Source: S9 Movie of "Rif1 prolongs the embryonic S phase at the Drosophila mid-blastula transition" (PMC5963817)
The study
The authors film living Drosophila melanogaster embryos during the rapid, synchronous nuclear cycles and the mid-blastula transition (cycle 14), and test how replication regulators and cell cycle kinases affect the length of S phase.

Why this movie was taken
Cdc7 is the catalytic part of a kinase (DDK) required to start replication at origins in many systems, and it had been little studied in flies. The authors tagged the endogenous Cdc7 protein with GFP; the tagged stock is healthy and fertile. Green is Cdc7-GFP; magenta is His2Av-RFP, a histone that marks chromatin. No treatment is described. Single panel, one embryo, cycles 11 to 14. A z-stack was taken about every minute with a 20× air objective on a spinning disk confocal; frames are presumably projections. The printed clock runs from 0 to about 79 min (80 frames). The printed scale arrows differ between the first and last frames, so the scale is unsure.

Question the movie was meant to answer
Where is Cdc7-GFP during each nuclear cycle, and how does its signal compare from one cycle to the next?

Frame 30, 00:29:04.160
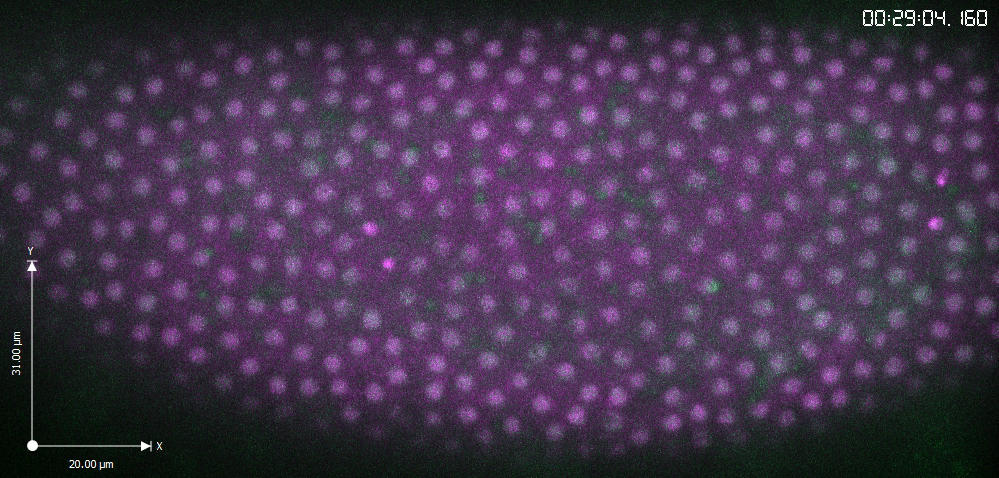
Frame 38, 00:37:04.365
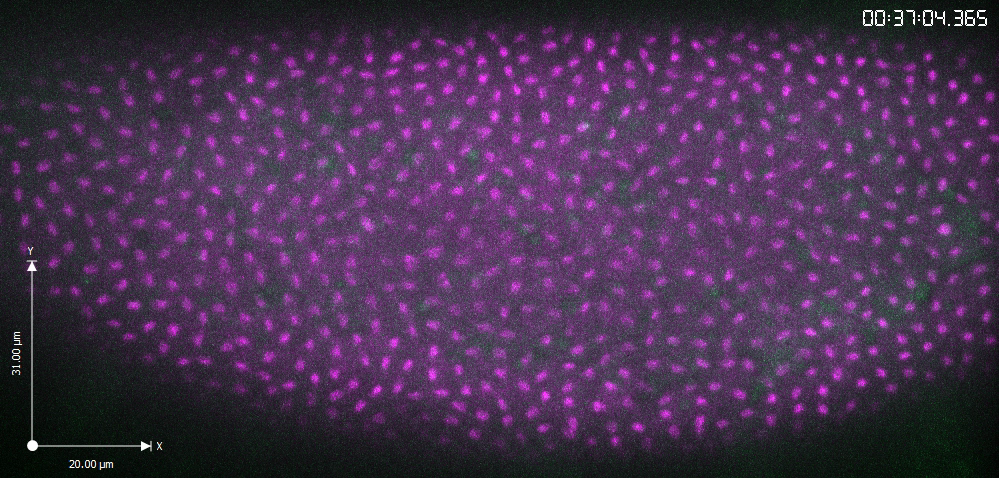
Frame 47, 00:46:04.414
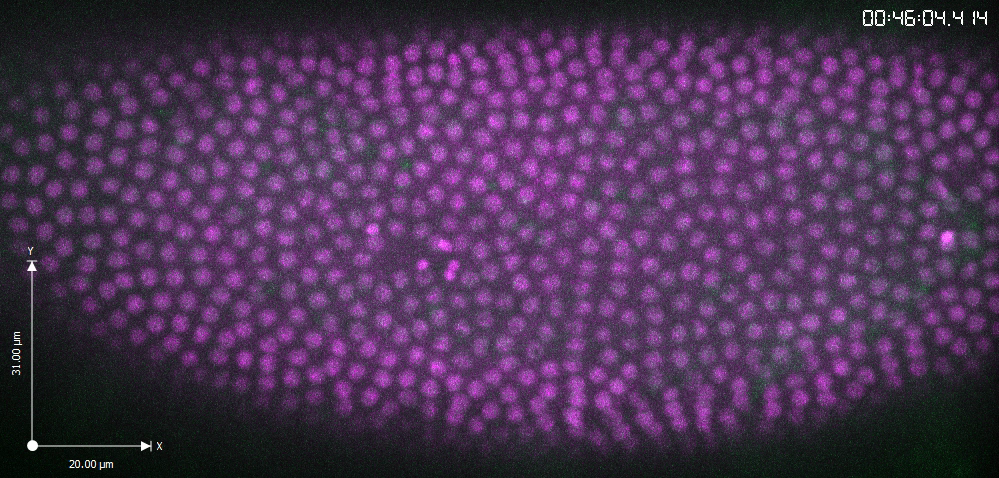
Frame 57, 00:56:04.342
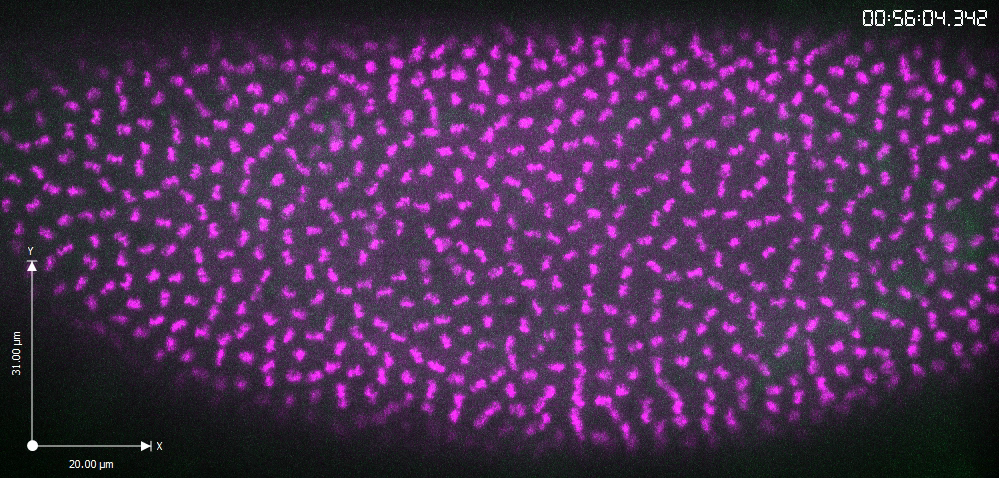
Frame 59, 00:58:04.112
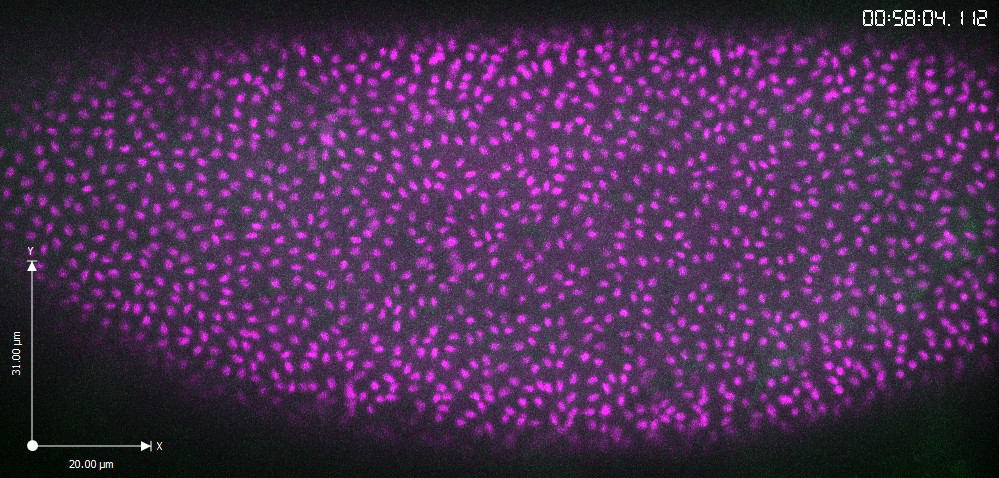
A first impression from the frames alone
Division failures recur in one region over three successive mitoses, and the last cluster lies away from the earlier ones. Seen: two nuclei in this region fail at mitosis 11, four nearby fail at mitosis 12, and after mitosis 13 a bright curved His2Av clump appears from 60 min in the same half of the embryo. It lies several nuclear spacings from the earlier group, whose remnants are still visible at their own site at 60 min. The clump is therefore probably a new failure rather than the old group relocated. Established: isolated nuclei are commonly lost from the blastoderm layer, and neighbouring spindles can fuse when furrows between them fail. Inference: repeated failure in one neighbourhood suggests a persistent local cause, such as defective furrows, freed centrosomes from lost nuclei, or cortical damage from mounting or light, rather than independent random errors.

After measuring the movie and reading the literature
Failing embryo nuclei turn out to be sisters
In this one fly embryo the eight nuclei that clearly failed to divide formed four pairs of sisters, which fits damage passed on from an earlier division better than a lasting bad patch, though the cause was not tested and a later paper has already reported that failing nuclei are lost as sisters.

Not tested: the cause. One embryo, no damage, centrosome or membrane marker, and no second Cdc7-GFP movie.

Fly nuclei at this stage divide together in shared cytoplasm. The first reader saw some fail in one region over three divisions and proposed a lasting local fault.

Two of the three divisions hold up. At mitosis 11 four nuclei of about 150 stayed single and bright: a pair left of centre and a pair at the right end. An outlier test finds these four and, besides them, only the printed axis (frames 29-30). At mitosis 12 four more of about 275 failed beside the left pair, and one old failure again did not divide. These four had weak histone peaks two to three minutes before, which may mean late condensation or greater depth. At mitosis 11 such lateness was slight.

The third event differs. Three nuclei came into contact beside a dark spot in interphase 13, before division, and the clump grew there, four to five spacings from the old group, which stayed in place. It is new, as the first reader said, but contact, fusion or a surface dent remain open.

Tracing families changes the picture. All 8 clear failures form 4 of 4 complete sister pairs, in three families. Chance is not excluded: 23% of close neighbour pairs are sisters, 10% of compact foursomes are two sister pairs, and I asked the question after looking. Pairing also varied with threshold: the left pair matched in 3 of 3 strict settings, the right in 2 of 3, and the left failed in one noisy run. A bridge was convincing in one mother, absent in her sister and in the right-hand mother. I favour inherited damage at about 0.6 for these eight nuclei. A local fault may contribute.

Low Cdc7 in failing nuclei appeared late in interphase in some, not in others, and not earlier. I do not rely on it.

In the source passages I read the failures are not mentioned, and Fig 7B shows only green. The biology is in print. A 2026 study found pairwise losses to be sisters, damaged nuclei failing to divide while neighbours do, and clustering. A 2022 study tied fallout to lagging chromosomes one division earlier. S8's wild-type embryo showed no such cluster by eye; S1 and S2 are too small.

Verdict: real, known in kind. The only new part, four cousins failing together, is one case.

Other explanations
1. Persistent local cause (furrows, centrosomes, cortical damage, light). For: mitosis-11 and -12 left sites adjoin (1 of 2 mitosis-11 sites is followed by new neighbours failing); central lagging regions are reported failure-prone (PMC13197460); sisters are neighbours, so sister pairing alone does not exclude it. Against: whole pairs fail with dividing nuclei between; the right site is remote; the third site is 4-5 spacings away. About 0.25, and it may act with lineage. Untested: no membrane or centrosome marker.
2. Independent single-nucleus errors. For: low-frequency loss is normal. Against: 4 of 4 sister pairs, clustering in a check. About 0.05. Independent errors in mother nuclei are part of the main explanation.
3. Fusion between neighbours. For: the clump's nuclei touch before mitosis. Against: the eight are separate before and after. About 0.05 for mitoses 11-12; about 0.5 for the clump.
4. Surface dent and projection at the clump. For: dark pit, overlap as at the embryo edge. Against: irregular bright chromatin after mitosis. About 0.4 as a contributor; no depth data.
5. Cdc7 shortage or tag effect. For: late-interphase Cdc7/His2Av is low on average in failing nuclei (random-4 p 0.004 at frames 19-21, 0.01 at 32-33). Against: p 0.24, 0.67 and 0.34 at earlier windows; carried by B, D and nucleus 18, while C and 25 are not low; uncorrected for five windows. About 0.05 as cause; may be a consequence.

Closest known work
Nearest: PMC13197460 (Nat Commun 2026, passages opened). Same: every pairwise loss traced was a loss of sisters; segregation defects precede loss at all temperatures tested; 137/137 damaged nuclei did not divide at the next mitosis while neighbours did; failures can cluster in lagging, central regions. Differs: heat study without Cdc7; the passages read do not describe two sister pairs of cousins failing together.
PMC9507124 (eLife 2022, passages opened): fallout preceded by lagging chromosomes in the previous division, in wild-type and Wolbachia-incompatible embryos; cites Sullivan 1990. Differs: D. simulans, no sister counts in the passages read.
Openings only: PMC5374399 (nuclear fusion in maternal-haploid embryos) and PMC3566930 (spontaneous mitotic asynchrony with reduced maternal MOF).
Left as new: only one family of four cousins failing together.

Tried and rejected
Low Cdc7-GFP as predictor: inconsistent. Bridges in all mothers: convincing in M1 only; automatic A/B and M1/M2 values at frames 15-16 and M1 at frame 25 are mispaired (offset 15-42 px) and not used. Whether the two left grandmothers were sisters: nuclei not visible before frame 4. Low-threshold mitosis-10 pairing (276 points, mostly too many) paired A and M1 with noise; replaced. Outlier test at frames 42, 43 and 61-63 misses failures, so neither its low nor its high p values there are relied on. Condensation ranks of a check included noise peaks; replaced by a check.

